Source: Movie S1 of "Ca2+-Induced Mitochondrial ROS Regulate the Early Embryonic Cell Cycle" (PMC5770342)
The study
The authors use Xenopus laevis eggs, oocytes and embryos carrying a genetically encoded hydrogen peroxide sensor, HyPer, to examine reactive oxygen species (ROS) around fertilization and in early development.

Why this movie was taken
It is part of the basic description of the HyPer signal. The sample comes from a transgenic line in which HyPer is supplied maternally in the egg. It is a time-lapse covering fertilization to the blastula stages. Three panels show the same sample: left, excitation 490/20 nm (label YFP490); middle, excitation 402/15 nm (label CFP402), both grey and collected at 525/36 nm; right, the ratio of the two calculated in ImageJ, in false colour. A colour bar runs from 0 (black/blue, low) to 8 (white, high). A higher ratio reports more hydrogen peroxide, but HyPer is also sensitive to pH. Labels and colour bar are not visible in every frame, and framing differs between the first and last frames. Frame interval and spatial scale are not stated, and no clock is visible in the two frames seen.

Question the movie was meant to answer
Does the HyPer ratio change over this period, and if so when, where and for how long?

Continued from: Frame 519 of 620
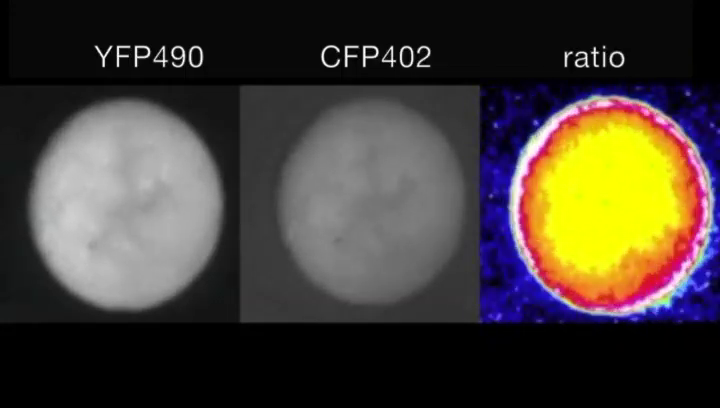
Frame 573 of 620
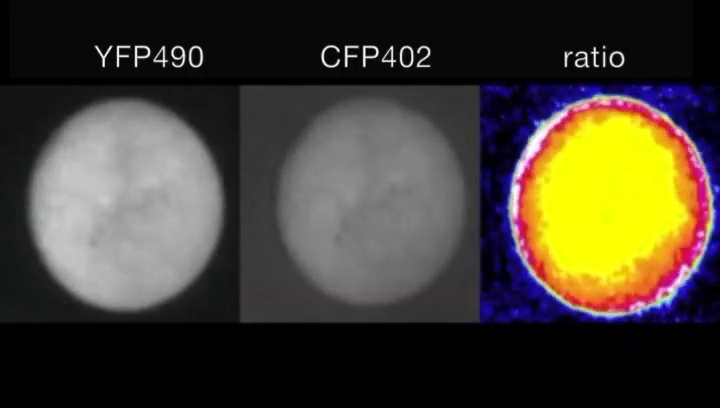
The embryo's vegetal surface is becoming smoother and more finely divided, as expected as blastula cells get smaller with each division. The small bright bulges and the ragged recess near the vegetal centre stay for the first half of the interval, then fade into a broad, shallow dark patch, while fine boundaries appear on the neighbouring flank. Smaller cells make less relief, and adhesion probably draws them flush. The small pit persists, but no single division can be followed.

HyPer's central plateau zone fluctuates early, then spreads unevenly toward the upper and far-flank margins, and the very high rim thins there. The higher-ratio zone shrinks from about 35 to 31 per cent of the face, a modest fall consistent with slightly lower peroxide or pH. The background flickers but is no lower at the end than at the start, so a shared offset does not explain it, although gradual flattening of the surface might. Brief, slightly lower flecks at the centre do not last. The raised state established after activation thus persists into late cleavage, easing slightly, with no clear cycle-linked swing.

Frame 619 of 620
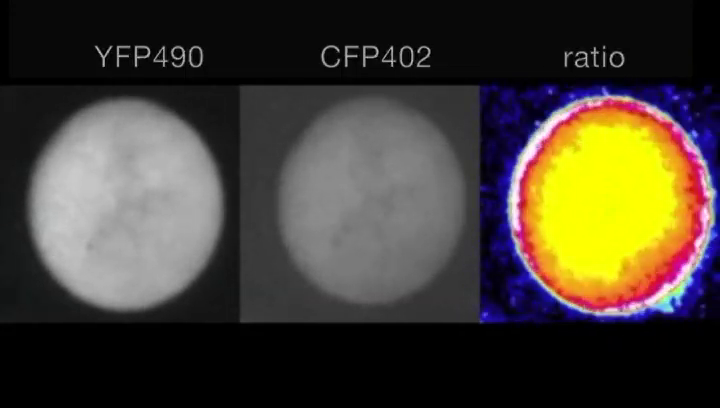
The embryo ends the movie as a smooth, finely divided ball, probably a blastula, with HyPer still in the raised state established after activation. The fine boundaries on one flank soften and the bright relief near the vegetal centre flattens into faint mottling, as expected when small, adherent cells lie flush. The small pit persists, and no individual division can be followed.

HyPer's ratio dips slightly midway: lower flecks return at the vegetal centre, outlast single-frame flicker, then fade as the higher zone and rim spread inward again. A brief fall in peroxide or pH could do this, but the background is also dark around the dip. The recovery only brings the face back to its level at the start of this interval, so the slight easing of the plateau stands.

Over the whole movie, the ratio rises across the visible face before first cleavage and never returns to its starting level, with regular swings through the early cleavages that later fade. Mitochondrial peroxide is a plausible source, but without a pH control, lasting alkalinisation remains possible.

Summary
The *Xenopus* egg carries maternal HyPer, whose 490/402 ratio rises when peroxide oxidises it or pH increases. No clock is shown, so times are frame numbers. The egg begins tilted and undivided at a low to intermediate ratio. Over frames 65–73 it rotates to show a smooth, probably vegetal face, as expected when activation lifts the envelope and gravity acts on dense yolk. The ratio then rises across this face, nearly completing by frame 93, while the 402 nm signal falls and 490 nm holds or brightens slightly, as sensor switching predicts. Calcium-stimulated mitochondria or cytoplasmic alkalinisation could drive this.

First furrow notches appear at about frame 165, second at 205–207, and a set dividing four vegetal cells into eight, probably fourth cleavage, at 271–275. On the raised plateau the ratio swings once per division, about every 35 frames, lowest around notch onset and highest as furrows advance. From about frame 400 the swings fade, vegetal cuts become uneven, and by 619 a smooth, probable blastula remains.

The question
The movie largely answers it. The HyPer ratio rises around the righting turn, mainly across frames 71–93 and well before first cleavage. The whole visible face rises (compare 1, 73 and 237) and stays raised to the end, easing only slightly after about 430. The rise is therefore sustained, with regular swings on top through at least seven cycles (165–395).

If each swing is one of the roughly 30-minute early cycles known in *Xenopus* (PMC3921120), the main rise takes about 20 minutes, the first notch comes about 80 minutes after the turn, and the raised state lasts some seven hours. These are estimates. The movie does not show the hidden animal half, or whether the dim, high-ratio rim is a cortical source. Because the egg turns during the onset, the 73–93 rise in a still egg is the strongest evidence. One embryo without a pH control cannot prove peroxide.

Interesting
1. A raised-ratio line follows the advancing ends of early furrows and fades behind them (171–249, 249–327). The early lines barely show at 402 nm, whereas a later furrow (397–429) brightens at both wavelengths like ordinary surface relief. New membrane might carry local peroxide or pH change; groove optics could mimic it. Confidence is low to moderate. Confocal imaging with a peroxide-insensitive HyPer mutant would separate these.

2. The ratio swings once per cycle, including one swing (about 233–267) when no new furrow is in view, probably the hidden third cleavage. Furrow shape therefore cannot explain it. Confidence in cell-cycle coupling is high here, since two other HyPer movies of the study swing the same way; the carrier, peroxide or pH, is undecided. Cell-cycle arrest and a pH control would test this. The later fading may be lost synchrony rather than a stopped rhythm.

3. Vegetal blastomeres divide unevenly, with a large flank cell apparently cut after its smaller neighbours (327–429). Yolk probably delays furrows, or the cell cycles themselves may differ. The unevenness is fairly certain, its cause is not. Tracking nuclei and furrows after redistributing yolk by gentle centrifugation could distinguish them.

